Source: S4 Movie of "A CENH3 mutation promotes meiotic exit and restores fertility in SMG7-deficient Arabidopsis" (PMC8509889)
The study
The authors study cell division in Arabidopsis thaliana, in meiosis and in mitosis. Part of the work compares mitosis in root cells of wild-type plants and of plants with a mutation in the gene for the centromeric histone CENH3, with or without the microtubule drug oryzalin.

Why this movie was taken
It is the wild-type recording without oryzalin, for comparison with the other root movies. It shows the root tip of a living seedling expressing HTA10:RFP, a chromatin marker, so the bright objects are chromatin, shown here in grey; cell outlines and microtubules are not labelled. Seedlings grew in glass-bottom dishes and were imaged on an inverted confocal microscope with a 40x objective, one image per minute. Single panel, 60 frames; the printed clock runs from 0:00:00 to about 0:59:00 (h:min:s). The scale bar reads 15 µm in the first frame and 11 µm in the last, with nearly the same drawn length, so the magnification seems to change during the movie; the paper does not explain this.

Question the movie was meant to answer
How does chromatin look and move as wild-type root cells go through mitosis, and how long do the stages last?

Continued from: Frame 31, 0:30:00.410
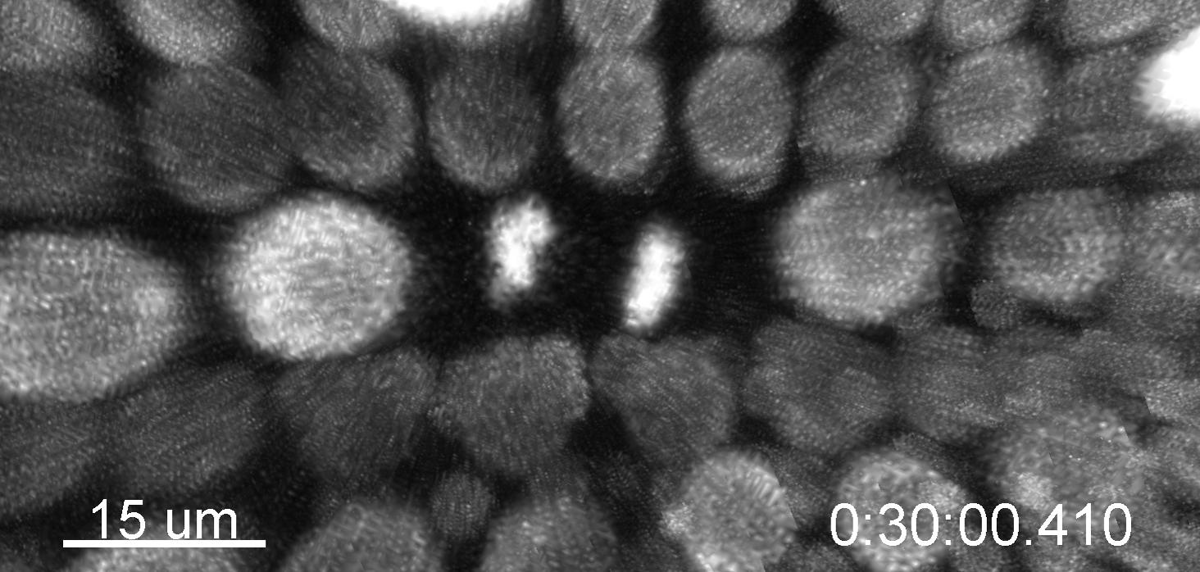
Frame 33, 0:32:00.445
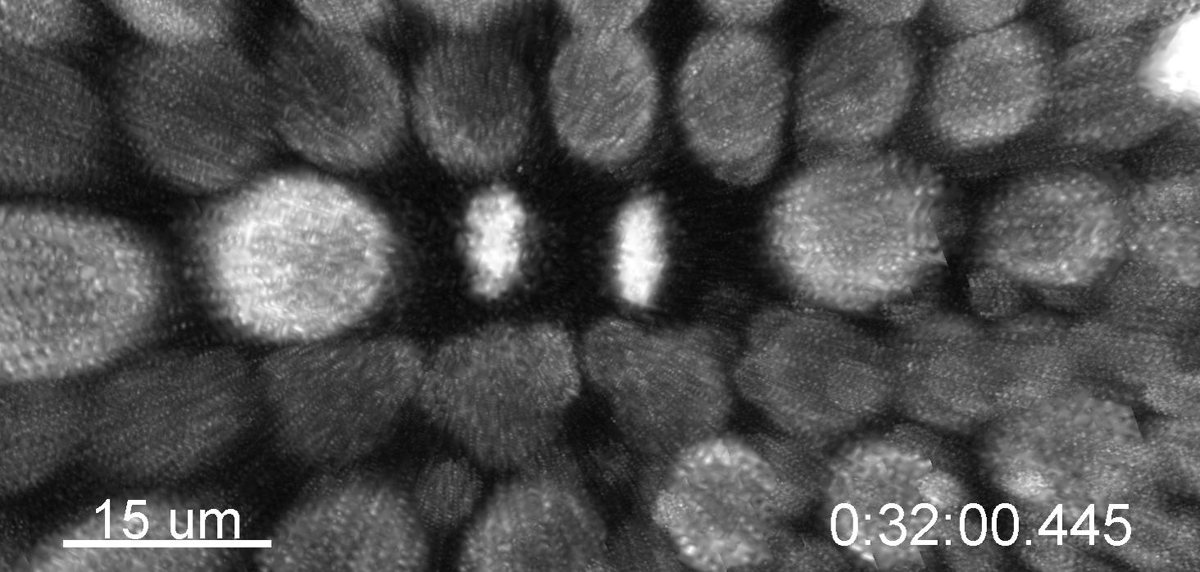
The dividing cell has finished most of its chromosome separation and is probably passing from late anaphase into telophase. The HTA10:RFP sets stay about 10.5 µm apart, centre to centre, at 31 and 32 min, barely more than at 30 min, so the poleward movement took only about three to four minutes from the first visible splitting.

The sets also lose their offset: both now stand squarely across the file, facing each other. The neighbouring nuclei in the row hardly change their alignment, so rotation of the division apparatus inside the cell explains this better than the changing view I also considered. It would help place the new wall straight across the file, although the phragmoplast is unlabelled.

One set has become slightly broader and smoother, which could be early decondensation or a small focus difference. Both remain dense bars, so nuclear envelope re-formation cannot be inferred yet. The gap stays free of resolved bridges or laggards, and the surrounding nuclei stay whole.

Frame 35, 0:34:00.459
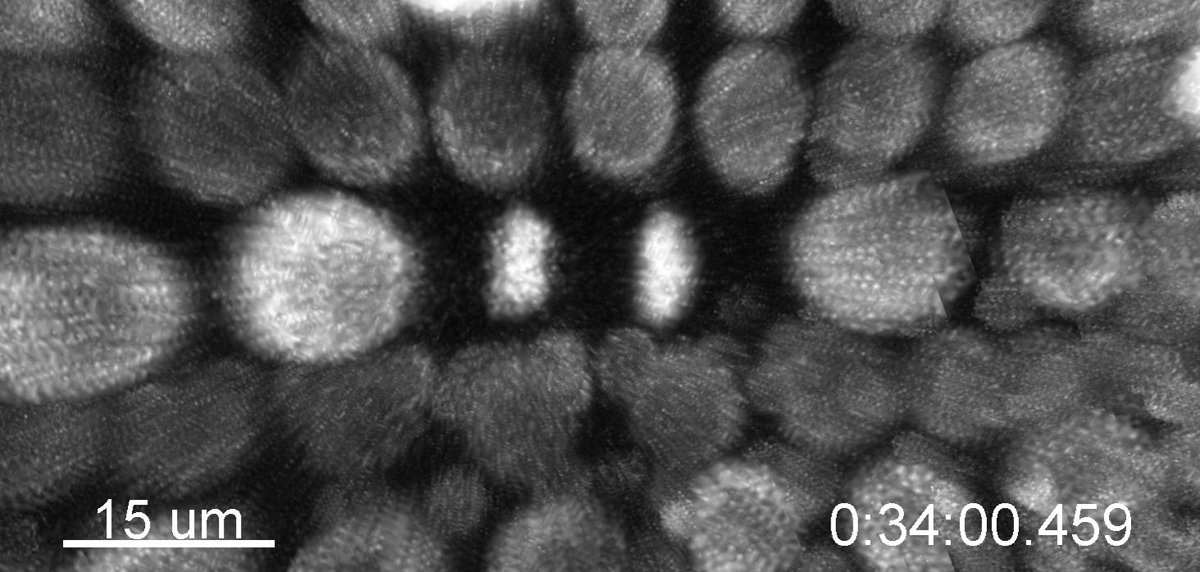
The dividing cell now holds its two chromatin sets apart rather than moving them: they remain about 10.5 µm apart, centre to centre, at 33 and 34 min, so the plateau that began near 30 min has lasted about four minutes. This strengthens the reading that poleward movement is over and the cell is in early telophase. In other plant cells, spindle remnants are reorganised at this stage into a phragmoplast, which guides vesicles to the growing cell plate. That is probably happening in the dark gap here, but nothing in it is labelled.

The set that was the narrower bar at 32 min is slightly broader by 34 min, and its partner looks a little dimmer and more granular. This could be the first loosening of chromatin, but the change is close to what focus alone could cause. Both sets are still compact bars, not rounded nuclei, and no bridge or laggard is resolved between them. The neighbouring nuclei, including the brightest, stay whole.

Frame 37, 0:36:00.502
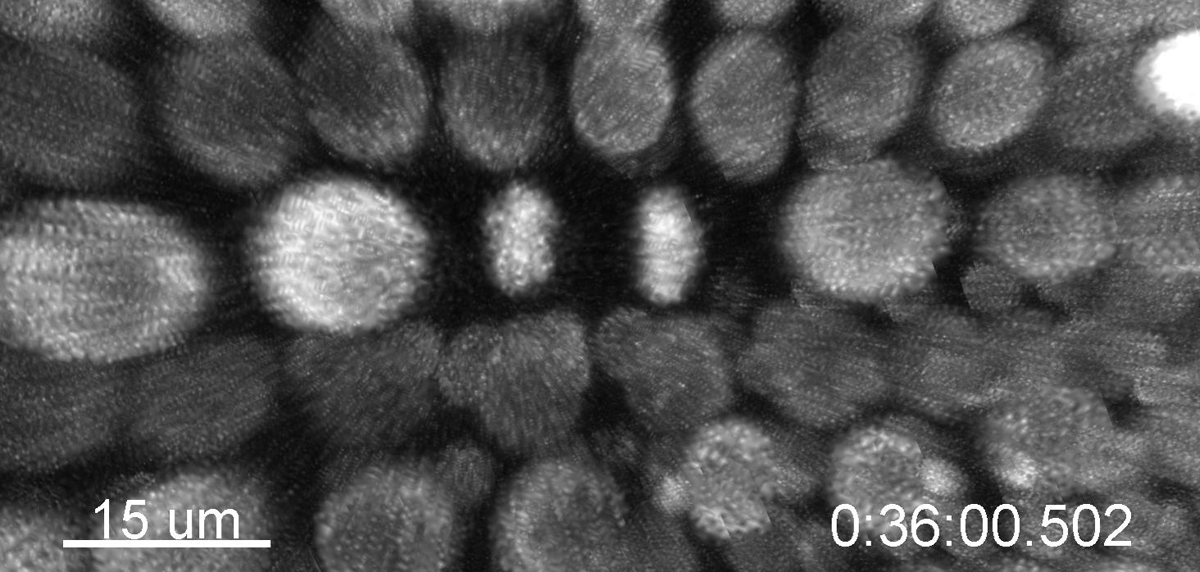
The dividing cell is probably starting to unpack its chromosomes, so the early telophase reading gains support. One chromatin set widens along the file from roughly 4 to 4.6 µm, mostly by 35 min, and becomes rounder and grainier. Its partner stays a narrow bar but is dimmer and grainier by 36 min. The bright neighbouring nucleus does not dim with them, so a general signal loss is unlikely. HTA10:RFP is therefore probably being spread through a larger volume as chromatin loosens, about eight to nine minutes after the sisters first separated. A slight tilt in depth could still explain why one set seems ahead.

In other cells, falling Cdk activity and phosphatases reverse mitotic condensation and let the nuclear envelope re-form on chromatin; neither is labelled here. The sets stay about 10.5 µm apart on the printed scale, but that scale does not follow the view: the undivided nuclei on either side have drawn about 5% closer together, as has the tissue around them. Judged against these neighbours, the sets have moved about 7% farther apart, so the plateau may be ending, with the phragmoplast or spindle remnants as possible causes. No resolved bridge crosses the gap, and no new wall can be seen. Neither daughter has a rounded nucleus yet, and the surrounding nuclei stay whole.

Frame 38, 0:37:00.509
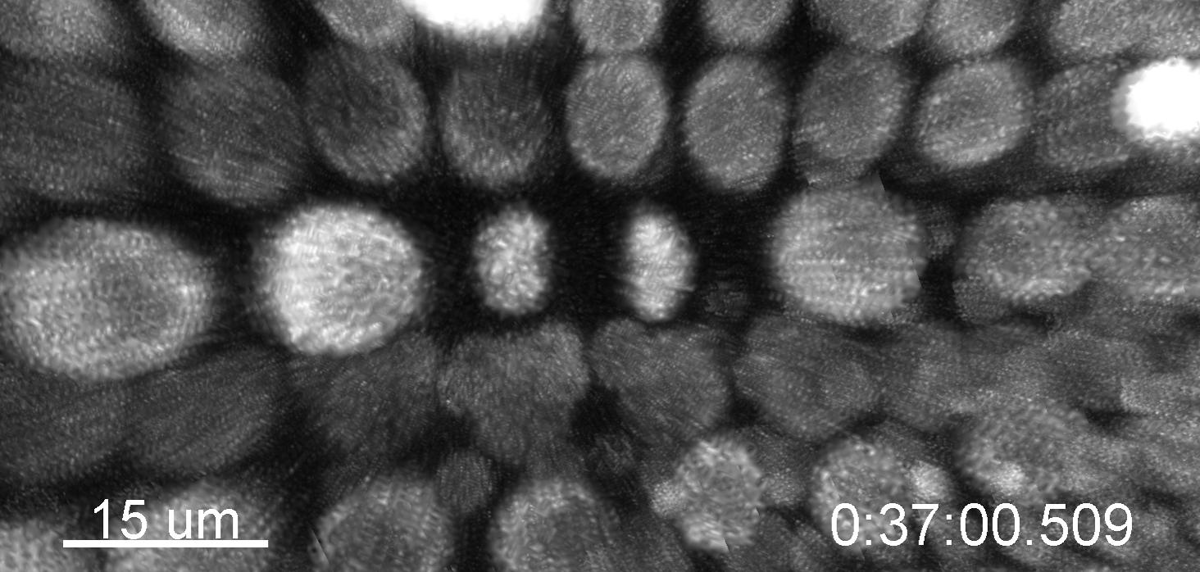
The dividing cell continues early telophase, and its second daughter set may now be loosening too. The set that had stayed a narrow bar is slightly wider along the file, by a few tenths of a micrometre, and bulges in the middle. Its partner, already ahead, is a little shorter across the file and so more oval, with its HTA10:RFP slightly dimmer and more evenly granular. These steps are small enough for focus to contribute, but they continue the trend since 35 min, which favours gradual decondensation over flicker. Histone-marked chromatin that is rounding up is probably becoming enclosed by new nuclear envelope, which is not labelled.

The sets remain about 10.5 µm apart on the printed scale, and hardly farther apart relative to the neighbouring nuclei than a minute ago. No bridge is resolved in the gap, where a phragmoplast is probably building the wall.

The neighbouring nuclei stay whole. The saturated body entering at the edge arrives as the whole root shifts, and cannot be staged.

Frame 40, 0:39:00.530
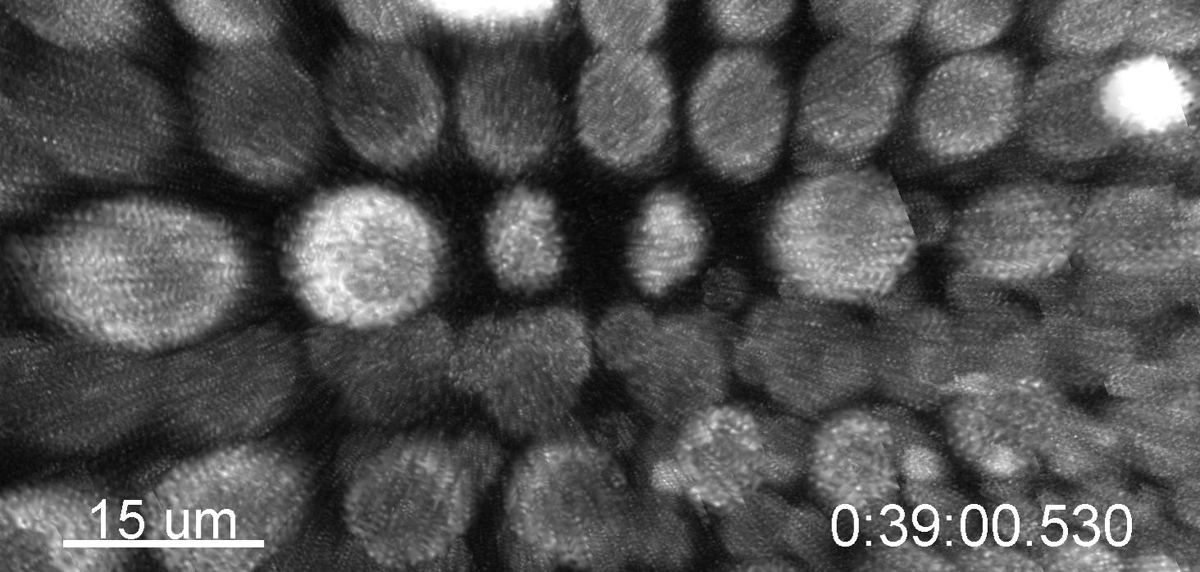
The dividing cell's two daughters are becoming more alike as telophase proceeds, because the set that lagged in loosening is catching up. By 39 min, this former bar is about half a micrometre wider along the file, slightly shorter across it and clearly dimmer in HTA10:RFP, close to its partner's grainy oval. The bright neighbouring nucleus does not dim, so the label is probably spreading as chromatin unpacks. That also makes the earlier difference between the sets look more like focus or a small delay than different fates.

The daughters stay about 10.6 µm apart on the printed scale, but the nuclei around them crowd closer as the view shrinks. Relative to the undivided neighbours in the row, the daughters are about 5% farther apart than at 37 min and 14% farther than at 34 min, so they are probably creeping apart 11 to 12 minutes after sister separation, far more slowly than in anaphase. No bridge is resolved. Both remain far smaller than interphase nuclei. Nuclear import through a re-formed envelope would probably drive later swelling.

The brightest nucleus now shows a dimmer round area, off-centre, inside brighter chromatin. This could be a nucleolus coming into focus or early condensation; one minute cannot decide.

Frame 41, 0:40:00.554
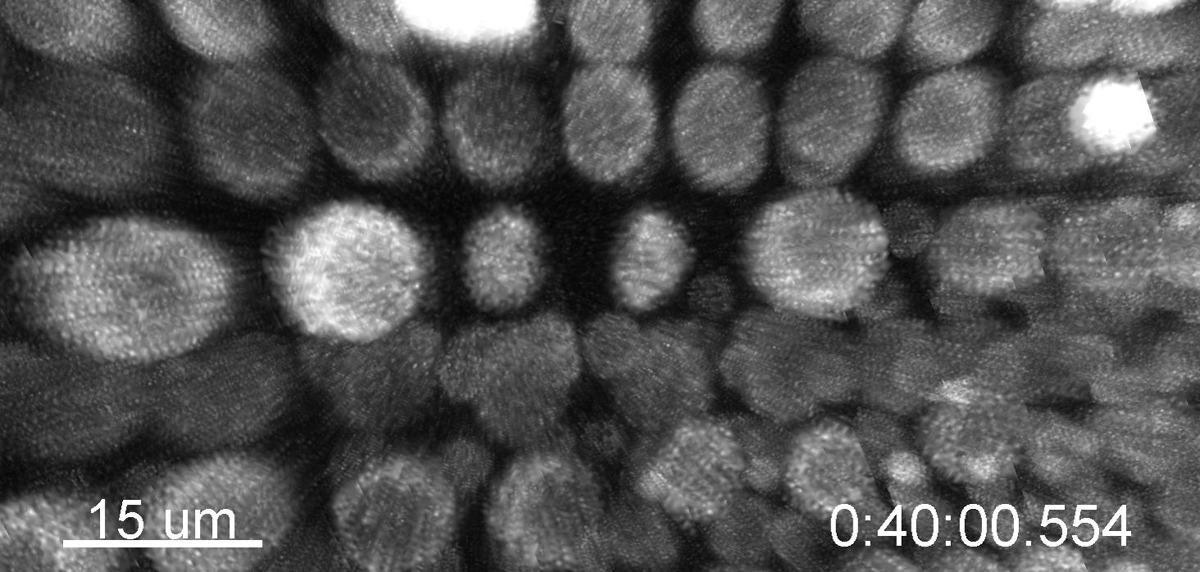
The two daughters continue telophase, and the former bar keeps catching up. Its HTA10:RFP is again a little dimmer and it is slightly wider along the file, while its partner, already a grainy oval, hardly changes. This continues the slow unpacking of chromatin 12 to 13 minutes after sister separation, but neither daughter yet has an interphase-sized nucleus or a visible nucleolus.

Their centres now lie about 11 µm apart, up from about 10.6 in one minute, while the undivided nuclei on either side draw 3% closer in the shrinking view. Relative to these neighbours the step is about 7%, larger than in the minutes before, so the slow parting of the daughters is probably real and quickening. Uneven spreading of chromatin could add a little. Kinetochore pulling is unlikely so long after anaphase; expansion of the unseen phragmoplast could contribute but cannot be read from chromatin. The gap still holds no resolved bridge.

In the brightest nucleus, the dimmer round area seen at 39 min is no longer distinct, and chromatin fills the nucleus with one side brighter. Condensation should have sharpened, so a nucleolus briefly caught by the optical section, or fluctuating texture, is likelier, and this nucleus is probably still in interphase.

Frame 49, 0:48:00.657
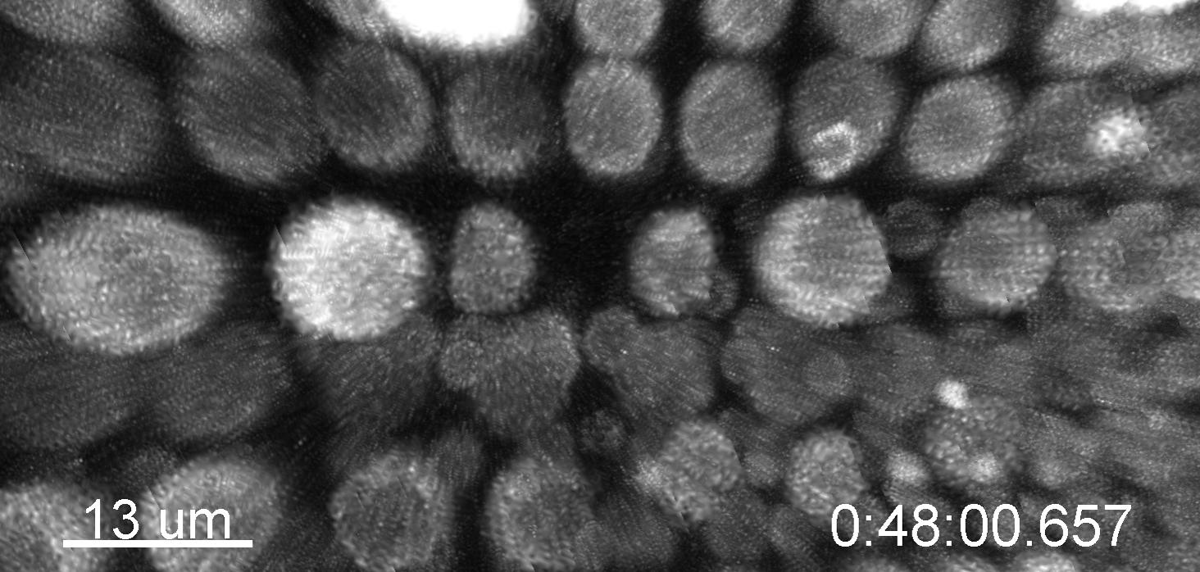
The two daughter nuclei are probably settling into their own halves of the divided cell. They keep moving apart, from about 11 to 12.5 µm, centre to centre, with nearly all of the change before 46 min. The printed scale understates this: the undivided nuclei on either side keep almost the same spacing in the image while the scale grows. Relative to them the daughters end about 20% farther apart than at 40 min, and almost half as far again as on the plateau that held until 34 min. Both end closer to those neighbours, with a wider dark gap between them.

This is far slower than anaphase, so kinetochore pulling is an unlikely cause. Phragmoplast or other cytoskeletal forces could reposition the nuclei, although none is labelled.

Twenty minutes after sister separation, both daughters are rounder, with dimmer, more evenly granular HTA10:RFP. Each covers about a third more area than at 40 min, against about a tenth for the brightest undivided nucleus, while its total signal hardly changes. That is what decondensing chromatin inside a swelling nucleus should do, so envelopes have probably re-formed. Neighbouring large nuclei stay whole. A small bright ring of clumps in an adjacent file appears only at 48 min. It resembles the first cell's ring at mitotic entry, but it overlaps another nucleus and one frame cannot stage it.

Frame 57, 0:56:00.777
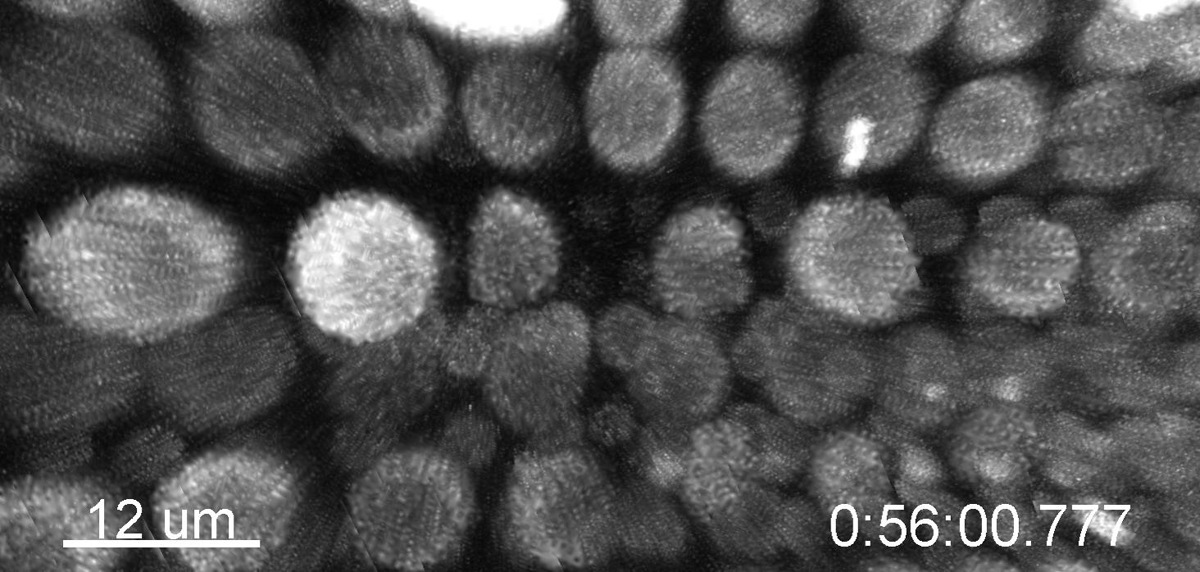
A second cell, in the adjacent file, has aligned its chromosomes, so the small ring I could not stage at 48 min was probably prometaphase chromatin. At 49 min its HTA10:RFP clumps open into an irregular cluster, and by 51 min they form a compact, very bright bar, which persists through 56 min. No straggling chromosome group is resolved. Between 50 and 53 min the forming plate swings by about 25° until it stands more nearly square across the file, then holds that angle; the neighbouring nuclei do not turn with it, so the spindle itself probably rotated. The large dim nucleus it overlaps stays whole, so the plate probably belongs to another cell at a different depth.

No sister separation is visible after at least five minutes as a plate, longer than the first cell's three to four. Spindle-checkpoint delay or ordinary cell-to-cell variation could explain this; kinetochore attachments are unlabelled. Yet only eight minutes have passed since the ring, whereas the first cell took about 11, so anaphase is not clearly late.

The first cell's daughters stay rounded and granular, and their spacing relative to neighbouring nuclei hardly changes, suggesting that their repositioning has ended.

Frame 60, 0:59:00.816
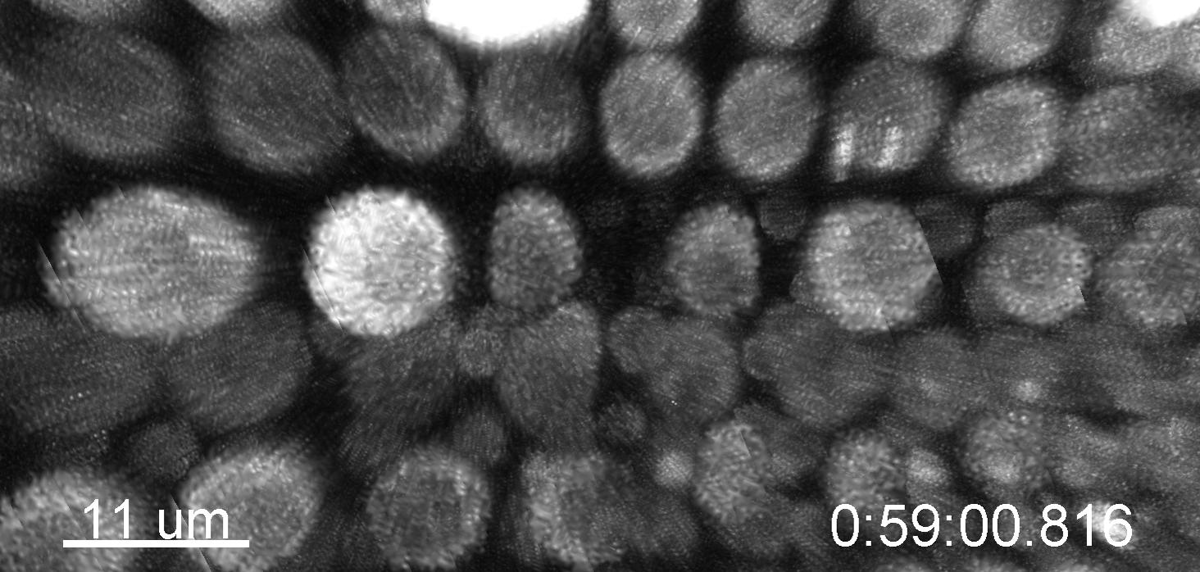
The second cell has entered anaphase. Its metaphase plate holds through 57 min, widens into a paired bar at 58 min, and by 59 min has split into two parallel HTA10:RFP sets roughly 2.8 µm apart along the file. Separase has probably cut the cohesin between sisters, letting kinetochore microtubules pull them poleward. The printed distance is half the first cell's at its first clear split, but this cell looks smaller throughout: its plate measured only about 3.5 µm, against 9 µm. Relative to plate length its sets are already slightly farther apart than the first cell's were, about four fifths against three fifths, so it is no less advanced. A difference in depth within the view probably explains most of the size gap. Each set is dimmer than the plate, as expected when chromatin is divided, though depth may contribute.

This plate lasted six to seven minutes, yet ring to first widening took about 10 minutes, against 11 in the first cell. That weakens my suggestion of a checkpoint delay: the first cell probably spent more of a similar total retrieving its late cluster. Arabidopsis checkpoint mutants also grow much like wild type without microtubule drugs [PMC11794483], so the checkpoint need not set normal timing. The overlapping nucleus hides any faint bridge.

The first cell's daughters move no farther apart. About 31 minutes after separation they remain smaller than neighbouring interphase nuclei, so nuclear regrowth outlasts this recording.

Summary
Root meristem cells add new cells to files by condensing, aligning and separating replicated chromosomes, then rebuilding two nuclei. HTA10:RFP shows the chromatin part of this. From about 10 min one nucleus became steadily more clumped while its neighbours did not. At 16 min it contracted into a ring of coarse clumps around a dark centre, and by 17 min a jagged mass, suggesting envelope breakdown. One late cluster, about one chromosome's worth, strayed about 9 µm, then rejoined, completing the plate by 23 min. The plate widened at 27 min, and sister sets were clearly apart at 28 min. They reached about 10 µm by 30 min and then held until 34 min. From about 35 min the chromatin loosened and the daughters rounded, swelled and crept farther apart until about 45 min. A second cell went from a probable prometaphase ring at 48 min to a plate by 51 min and anaphase at 58–59 min. Other readable nuclei stayed whole, mostly in probable interphase. Spindle, envelope and phragmoplast were inferred.

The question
The movie answers it clearly for the middle of mitosis, but only partly overall. In the first cell, visible condensation took about six minutes (10–16 min), ring to full alignment about seven (16–23 min), the complete plate lasted three to four (23–26 min), and poleward separation took three to four (27–30 min). Telophase loosening ran from about 35 min and was unfinished at 59 min. The second cell's plate lasted six to seven minutes (51–57 min), but its time from ring to widening was similar, about 10 minutes against 11. No bridge or lagging chromosome was resolved. The true start of prophase and mitotic exit cannot be timed. Two cells, one-minute sampling and shifting depth limit durations. Distances are weaker: the printed scale does not follow the zoom of the tissue, and the two plates differ more than twofold in printed length, so slow movements were judged against neighbouring nuclei.

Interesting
1. One chromosome group aligned late (18–23 min), yet no laggard was resolved in anaphase. Wild-type cells may tolerate and correct early attachment errors. I am confident of the movement, but not of its cause. Imaging CENH3 and microtubule markers together, with and without checkpoint mutations, would test whether anaphase waits for the cluster.

2. Division axes turned twice. The first cell's sister sets lost most of their offset between 30 and 31 min, and the second cell's plate swung about 25° between 50 and 53 min, while neighbouring nuclei did not turn. The division apparatus may rotate to correct the division plane. My confidence is moderate. Three-dimensional imaging with spindle, phragmoplast and membrane markers, including in preprophase-band mutants, would test this.

3. The daughters moved apart long after anaphase. Relative to undivided neighbours, their spacing grew by almost half between 34 and 48 min, nearly all of it by 45 min. Phragmoplast or other cytoskeletal forces could be repositioning the nuclei. My confidence in the movement is fairly high, since several rows of nuclei serve as rulers, but low in its cause. Imaging microtubules, actin and the cell plate, then applying oryzalin or an actin drug after anaphase, could separate these forces.

